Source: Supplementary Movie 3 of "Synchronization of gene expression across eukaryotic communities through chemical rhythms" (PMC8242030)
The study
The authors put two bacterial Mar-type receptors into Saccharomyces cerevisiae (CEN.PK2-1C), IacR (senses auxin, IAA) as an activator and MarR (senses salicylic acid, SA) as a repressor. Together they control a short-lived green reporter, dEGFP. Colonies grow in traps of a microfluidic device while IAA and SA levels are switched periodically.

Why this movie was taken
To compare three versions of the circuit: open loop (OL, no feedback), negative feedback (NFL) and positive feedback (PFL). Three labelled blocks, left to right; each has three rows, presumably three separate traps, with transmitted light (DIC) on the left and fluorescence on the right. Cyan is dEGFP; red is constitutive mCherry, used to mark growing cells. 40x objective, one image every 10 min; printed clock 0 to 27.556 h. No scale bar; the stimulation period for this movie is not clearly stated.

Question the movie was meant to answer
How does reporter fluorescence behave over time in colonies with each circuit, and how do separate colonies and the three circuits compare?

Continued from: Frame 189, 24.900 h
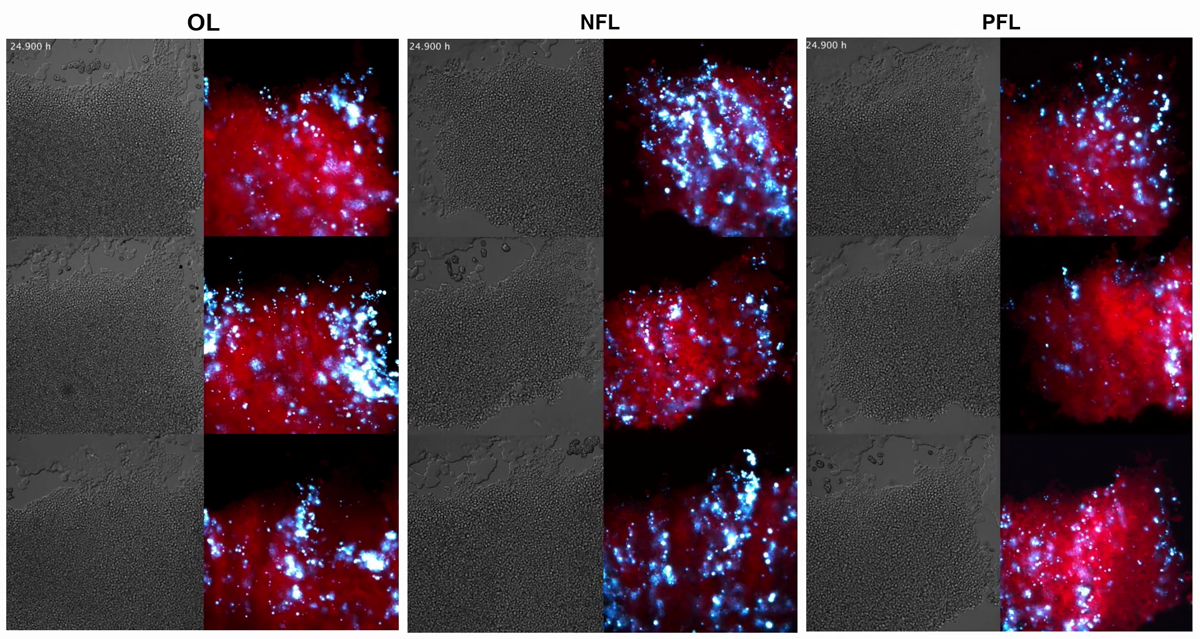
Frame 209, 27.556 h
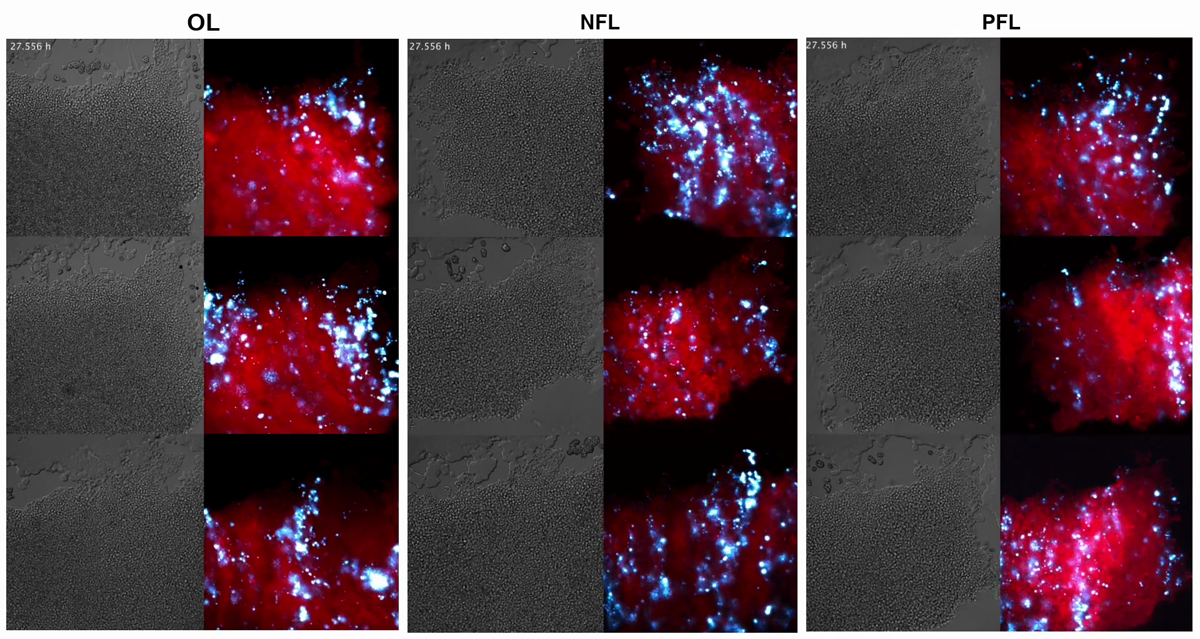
The cells complete one more synchronised pulse before the recording ends. dEGFP rises across all three NFL colonies by about 26.2 h, peaks near 26.4 h and falls by 27.6 h, and the PFL colonies peak with them at 26.4 to 26.7 h. OL cells again run out of step, low near 26.2 to 26.4 h and high near 27.1 h, in the middle colony as in the other two. Every colony has now followed the same rhythm, with OL offset from NFL and PFL.

Colony make-up still sets how much signal each pulse carries. In the middle NFL colony the pulse looks weak because few of its cells are dEGFP-positive, yet those cells still lose about half of their signal between pulses. Its lower-margin positives disappear, perhaps diluted or lost from the trap.

PFL cells keep a mixed state. The middle colony's positive flank pulses more shallowly than before, from a higher level. That could reflect stronger local self-activation, but a thicker layer of cells or an inherited difference unrelated to feedback would look similar. Opposite feedbacks share one phase here, so the OL offset probably reflects hormone timing or another property of that block, which unmarked hormone phases leave open.

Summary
These yeast use an auxin-sensing IacR activator and a salicylic-acid-sensing MarR repressor to control a short-lived dEGFP. In a closely related circuit auxin inhibits IacR and salicylate inhibits MarR (PMC9711524), so reporter should rise when salicylic acid replaces auxin, and degradation and growth dilution should clear it afterwards. All nine colonies pulse throughout, about every 2.2 h on the printed clock: OL peaks near 0.7, 2.7, 5.0 h and on to 27.1 h; NFL and PFL peak together near 1.8, 4.0, 6.2 h and on to 26.4 h, when OL is low. In a companion movie labelled 4 h and 8 h stimulus, pulses recur every 4.5 and 8.9 h, so 2.2 h here fits a 2 h stimulus. Periodic hormone switching is the likely driver.

Growth also remade the colonies. The upper NFL colony advanced until about 13–14 h, reaching the edge of view in places. Where its margin stayed visible it then held while clusters kept moving outward, so growth was probably balanced by washout. Bright OL and NFL masses present early were much reduced by 21–27.6 h, whereas positive files became more prominent in the lower PFL colony.

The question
The movie answers most of this. Reporter fluorescence cycles in all three circuits, and replicates share timing while differing in amplitude and positive fraction. PFL pulses are easy to miss because few cells carry them, but proportionally they overlap those of NFL: most colonies lose a quarter to a half or more of their signal between pulses. Positive cells along the middle PFL flank and the lower PFL file persist yet still pulse, so positive feedback did not lock cells on.

Feedback sign does not set the timing, since NFL and PFL share one phase. Why OL is offset is unresolved: hormone phases are unmarked, starting states differ (0 h), bright cells saturate and only three traps represent each circuit. Amplitudes need unclipped traces aligned to the inputs.

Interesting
1. NFL lineages keep their responsiveness. In the upper colony, bright and reporter-poor streaks run side by side outward for hours across several pulses, which could reflect inherited receptor dosage, or mutation; the related circuit was carried on episomal plasmids at about 10–30 copies (PMC9711524), which could be shared unequally at division. I am fairly sure of the pattern, unsure of the cause. Test: track lineages, then re-culture and sequence sorted cells and count plasmids.

2. Circuit-responsive cells may be losing ground in some colonies. Compared at pulse peaks, the dEGFP-positive share of the colony falls from about 0.36 to 0.11 in middle NFL, 0.66 to 0.20 in bottom NFL, 0.43 to 0.08 in upper OL and 0.54 to 0.19 in middle OL. It does not fall overall in lower OL or in middle and lower PFL. Expression burden or plasmid loss could favour silent cells, but chance washout or changing colony thickness or display could contribute. Confidence is high for the decline, low for selection. Test: compete sorted positive and negative cells, and check circuit integrity.

3. Some positive groups at the colony fringe stay in place and bright, notably above the bottom NFL colony and in the upper PFL trap from 0 to 27.6 h, with little visible mCherry where they lie outside the colony. They may be non-growing cells that do not dilute reporter, or autofluorescent dead cells. Confidence is moderate. Test: viability staining and a reporter-free control.

